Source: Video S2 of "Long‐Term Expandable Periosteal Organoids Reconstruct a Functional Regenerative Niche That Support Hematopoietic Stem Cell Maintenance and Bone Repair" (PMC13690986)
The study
The authors take cells from the periosteum, the thin membrane covering bone, of the femurs and tibias of 6-week-old Sprague-Dawley rats. They remove Desmin-positive muscle cells by sorting, embed the rest in drops (domes) of Matrigel, and test whether they can be grown as three-dimensional organoid cultures.

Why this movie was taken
It is cited with the basic description of how the cultures are set up. A single Matrigel drop (40 µl in the standard protocol) is filmed in growth medium containing several growth factors; a ROCK inhibitor is normally added for the first 2-3 days. The image is label-free, greyscale transmitted light, with no fluorescent marker, in one panel. The paper mentions Incucyte live imaging, probably used here. The printed clock runs from 0 d 0 h to 7 d 18 h, so frames are about 2 h apart. Scale bar 1 mm; the field is about 7 mm wide. The passage number, and how this movie differs from Video S1, are not stated.

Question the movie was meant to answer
What do the embedded cells and the Matrigel drop do over the first week or so of culture?

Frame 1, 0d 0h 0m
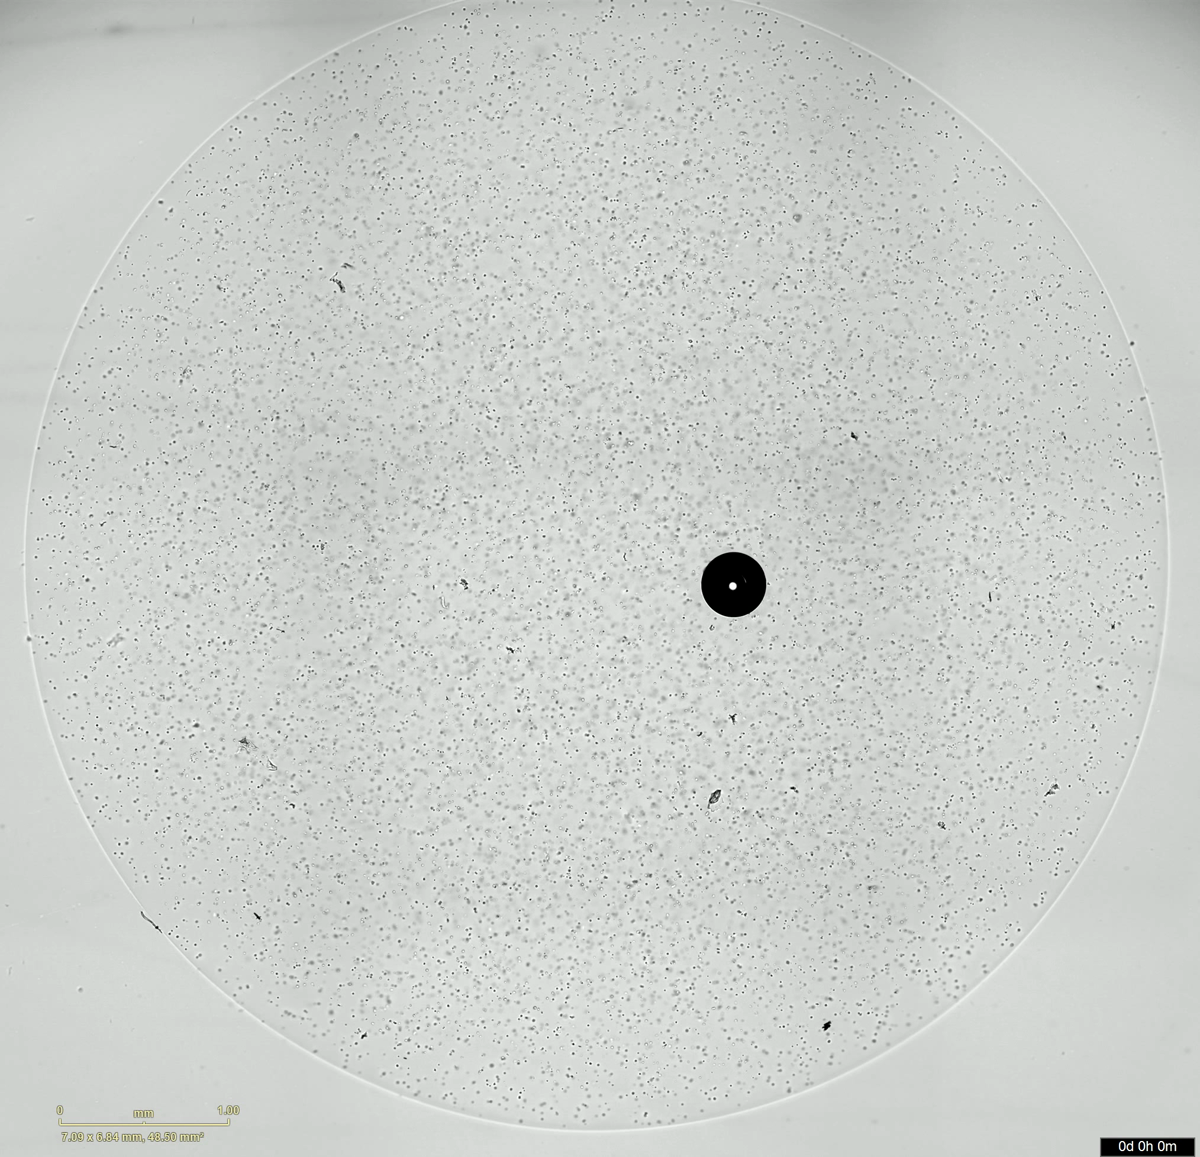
Periosteum normally holds fibroblasts and skeletal stem and progenitor cells in a collagen-rich sheet, and in the animal these cells divide and make cartilage and bone after a fracture. Here that tissue has been taken apart and its Desmin-negative cells placed in Matrigel, a soft gel rich in laminin and collagen IV. Growth factors diffuse in from the medium, while the ROCK inhibitor, if used here as usual, dampens actomyosin contraction and helps freshly detached cells survive. To spread, the cells must grip the gel through integrins, then push or digest a path through it. The movie asks whether they stay single, divide into clusters or link into a network, and whether their combined pulling deforms the drop.

At time zero the cells are still separate and rounded, thousands of small dots with no visible processes, as expected of cells that have just lost their attachments. They lie at several depths, since some are sharp and others blurred, and they fill the drop fairly evenly to its edge. The drop is a smooth disc nearly 7 mm across, so no contraction is evident. A few irregular dark pieces are probably undigested tissue or debris, and the large black sphere is a trapped air bubble. Viability and cell type cannot be read from this frame.

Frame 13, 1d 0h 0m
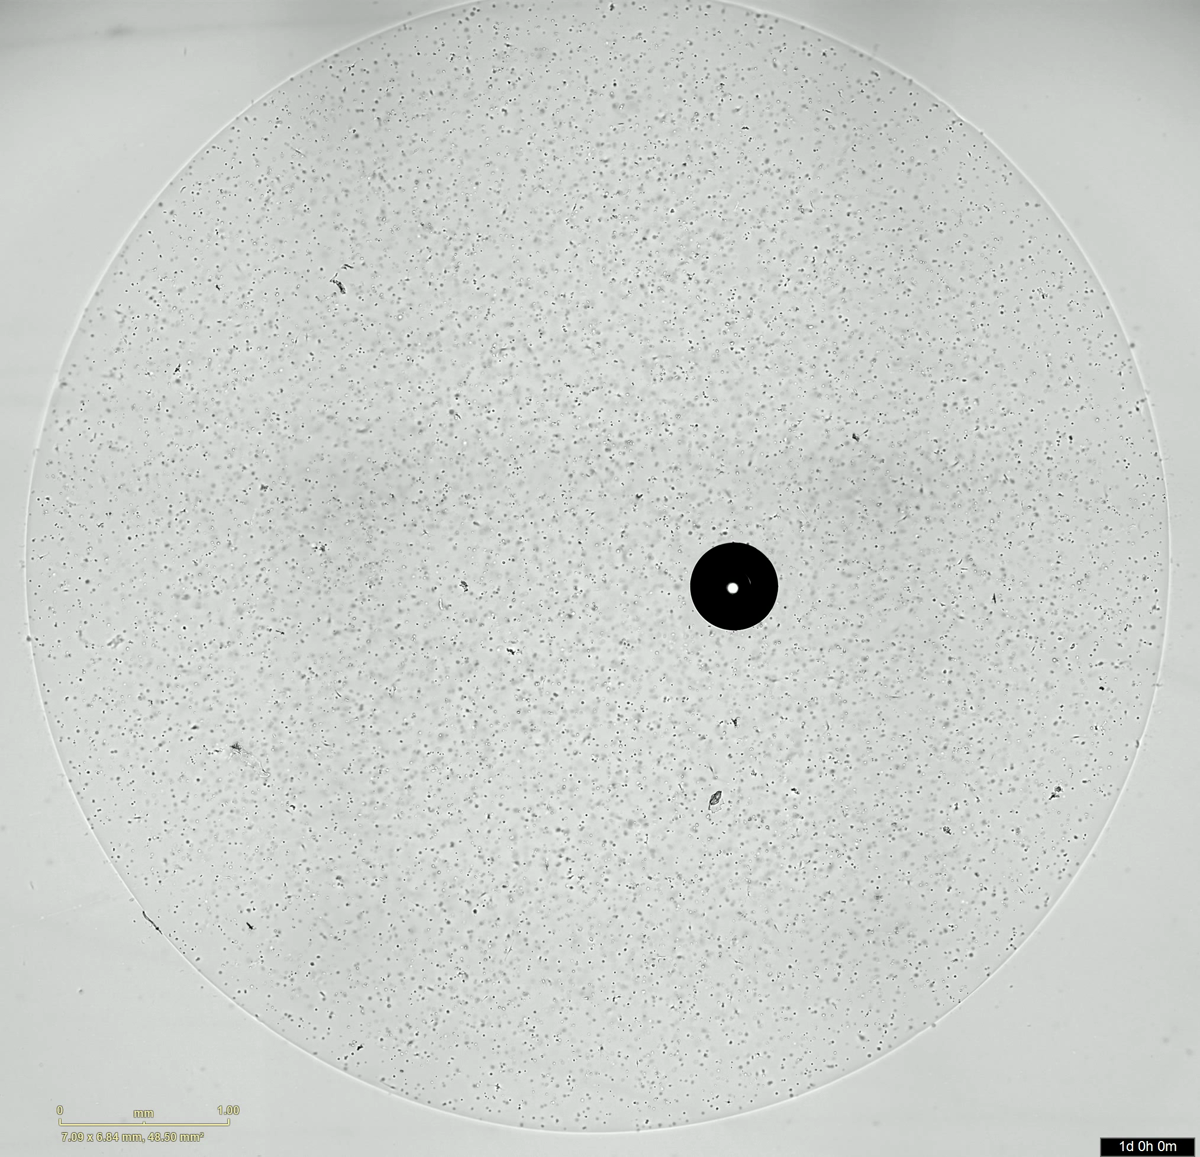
A minority of the periosteal cells are beginning to grip the gel and elongate, while most remain single and round. By one day, short spindle-like or angular cells are scattered through the drop, more evident late in the day than in its first hours. This lag probably reflects the time needed to rebuild surface receptors lost in digestion, engage laminin through integrins and extend actin-driven protrusions into a dense gel. ROCK inhibitor, if present, would favour thin protrusions while limiting contraction.

The cells have formed no clear clusters or network, and I cannot see a convincing rise in number, so division has not visibly contributed yet. Some of the still-round cells may be dead or dormant. The drop keeps its outline, but the embedded cells and debris creep outward together, by about 20 µm near the rim and less toward the centre. The soft gel is probably still swelling or settling; cell contraction would move them the other way. The bubble widens from about 0.38 to 0.52 mm, mostly within 8 h, then stops, which fits gas leaving the warming gel rather than cell activity.

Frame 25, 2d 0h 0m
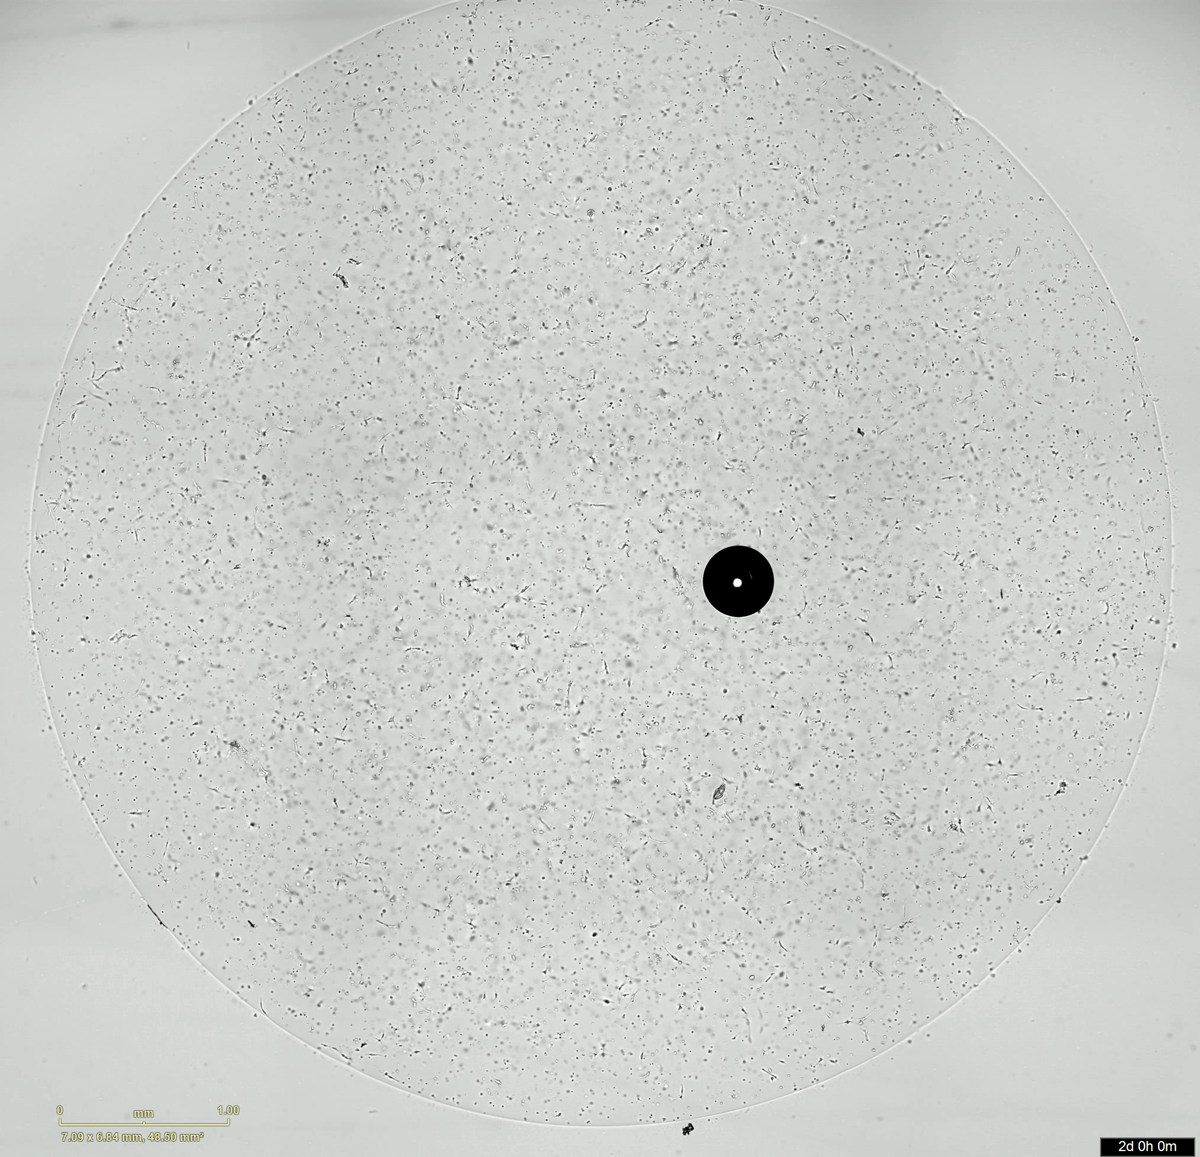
Many more periosteal cells have now switched from surviving to exploring the gel. Spindles, some apparently 100-200 µm long and a few branched, are scattered across the drop and among still-round neighbours. The change is gradual at first and clearest in the last 8 h or so. These cells are probably extending actin-driven protrusions stabilised by microtubules, with integrins gripping laminin and secreted proteases perhaps loosening the gel. ROCK inhibitor, if still present, would favour such long, thin shapes.

The spindles point in many directions, which suggests that each cell is responding to local adhesions rather than to a shared tension. Some lie close together, notably near one edge, but there is no continuous network or obvious cluster. Division cannot be separated from spreading here. The many round cells may be slower, a different type, or dead.

The drop stays about the same width, so no collective contraction is measurable. The bubble steadily shrinks to about 0.42 mm, probably as its gas dissolves.

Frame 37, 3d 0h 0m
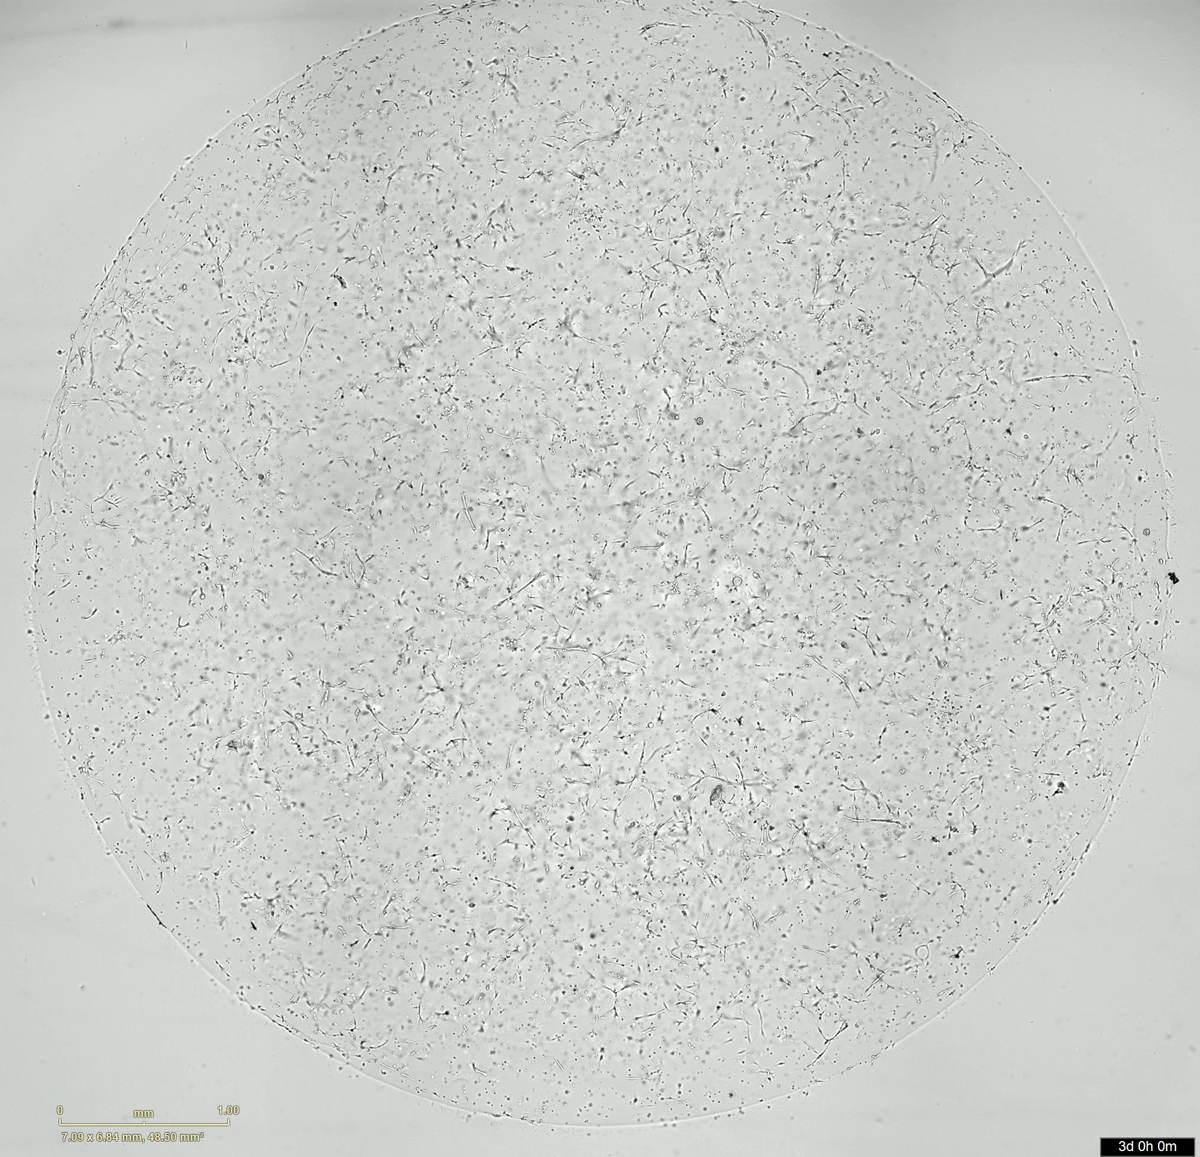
The periosteal cells are moving from scattered probing to gel-wide invasion. Spindles become more numerous, longer and more branched over the whole day, most clearly from about 2d 12h. Some processes now seem to span 200-400 µm, though the longest may be several cells end to end. Cells that already grip the gel are probably widening their paths with membrane-bound proteases, and growth factors may be sustaining motility. Division may add cells too, but I cannot follow one through it.

Neighbouring spindles increasingly touch or overlap, forming small local meshes, while orientations stay mixed and no drop-wide network exists. Near the rim, several elongated cells now lie along the boundary, probably guided by the gel's edge or the surface beneath it. Many cells remain round, so the population is still mixed.

The drop keeps its width, but the gel near the rim stops its slow outward creep and, in the last 6 h or so, just begins to move inward, while the gel nearer the centre still creeps outward. This is probably the first shared cell pulling, although the end of gel settling cannot be excluded. The bubble shrinks faster and vanishes between 2d 18h and 2d 20h, as expected of dissolving gas.

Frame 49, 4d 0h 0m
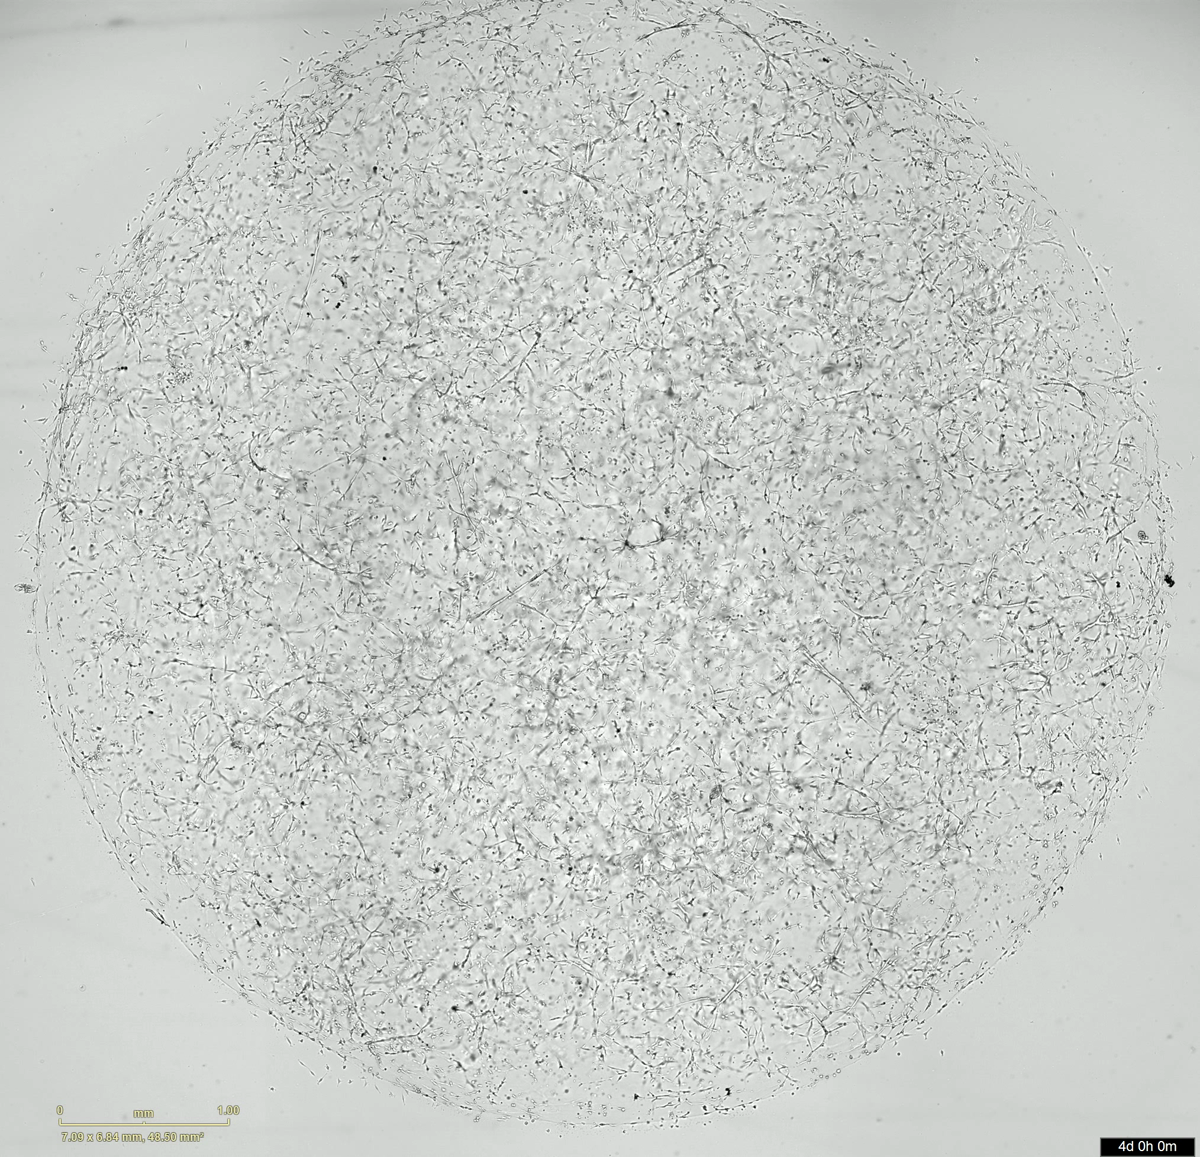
The periosteal cells are joining their local meshes into a nearly drop-wide, still loose network, and they have begun to draw the gel inward behind a fixed rim. Elongated cells multiply steadily through the day and cross at many depths, so some apparent contacts are only overlap. Fewer round cells stand out, so late spreaders have probably joined in, but the gain in cell material also makes division likely, although I cannot follow one.

The outer third of the gel creeps inward by roughly 10-20 µm, and some debris pieces on opposite sides approach by 30-40 µm, while the centre hardly moves. The drop keeps its width, probably because its rim still grips the plastic. If ROCK inhibitor has been withdrawn on schedule, returning actomyosin contractility could contribute.

Near the centre, cells enclose an open loop about 0.2 mm wide from roughly 3d 12h, and its dark corners thicken, perhaps as cells gather and pull there. Nothing shows that it is a vessel. The bubble's former site stays a pale, cell-poor gap that cells largely fill by 4d.

Cells also crowd along the rim. A few spindles already lie outside it by about 3d 12h, and more join them around the edge by 4d, probably having crawled onto the plastic.

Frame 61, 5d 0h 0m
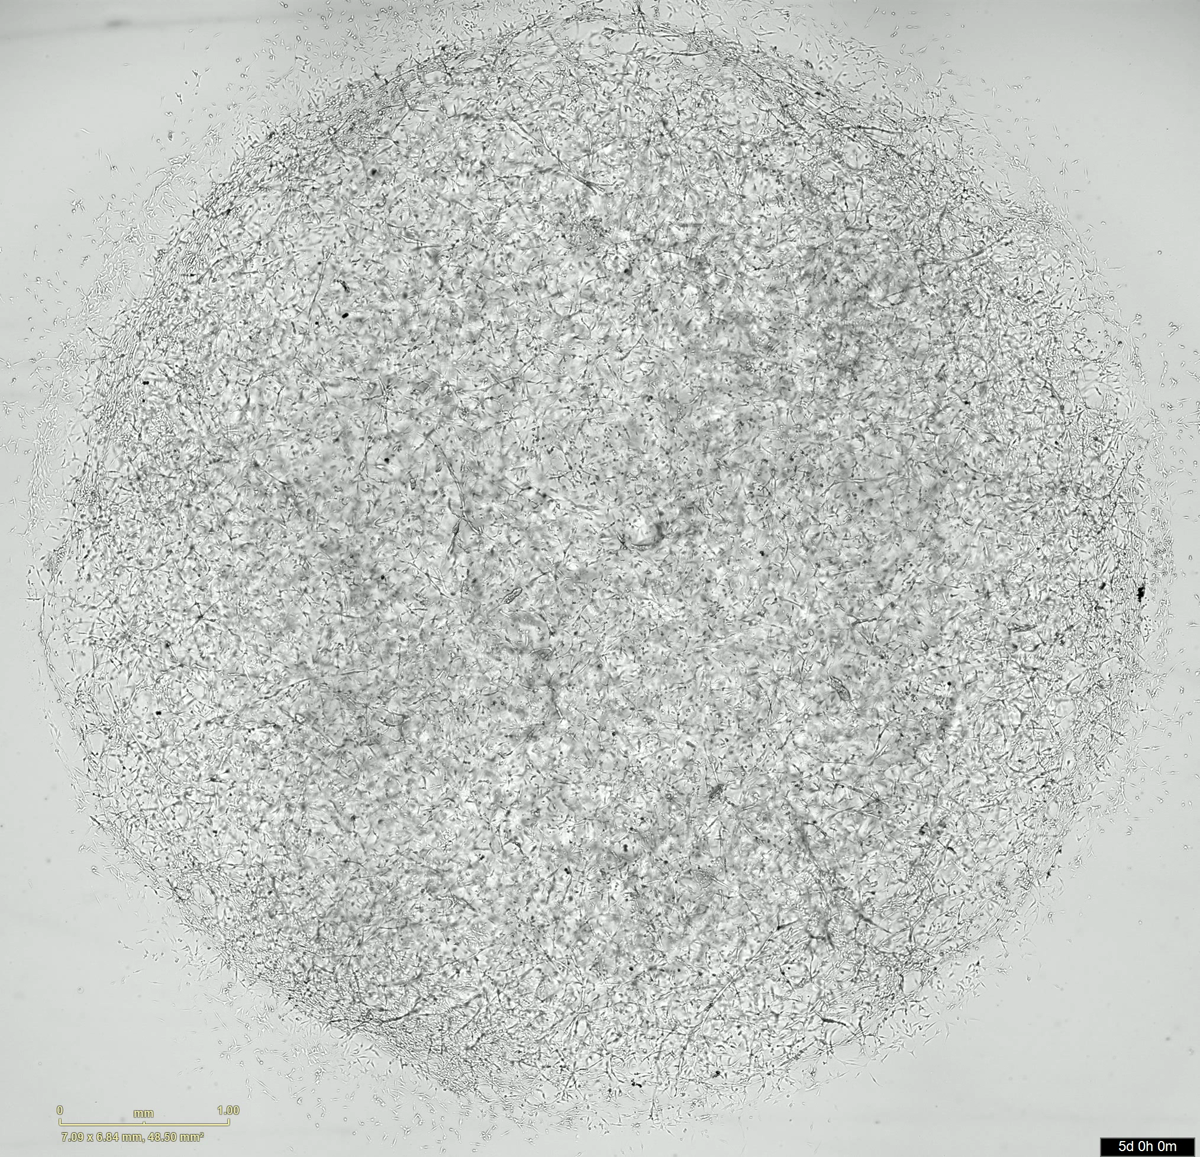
The periosteal cells now pull hard enough together to draw in the drop's margin, turning the earlier inward creep of the gel into visible contraction. The margin moves slowly at first, then faster after about 4d 12h, and the inward motion spreads from the outer gel toward the centre. A dark fragment at the edge shifts roughly 0.17 mm inward, and the smooth circle becomes uneven, with flattened sides and a peak, probably where the gel still grips the plastic. Actomyosin tension is probably passing through integrins and the joined network, helped by proteolytic softening and, if the inhibitor has been removed, by restored ROCK activity.

Inside, elongated cells pack much more densely, which fits continued division plus mild compaction. Two long, straight strands shorten from about 0.7 mm to 0.15-0.2 mm, one early and one late. Each thickens and turns lumpy as it shortens, which fits multicellular cords drawing in on themselves better than tilting out of focus. Myotubes from muscle cells missed by sorting are another possibility.

A widening halo of single cells outside the rim supports real escape onto the plastic, and the retreating edge probably leaves some behind. The central loop persists but distorts, still without evidence of a vessel.

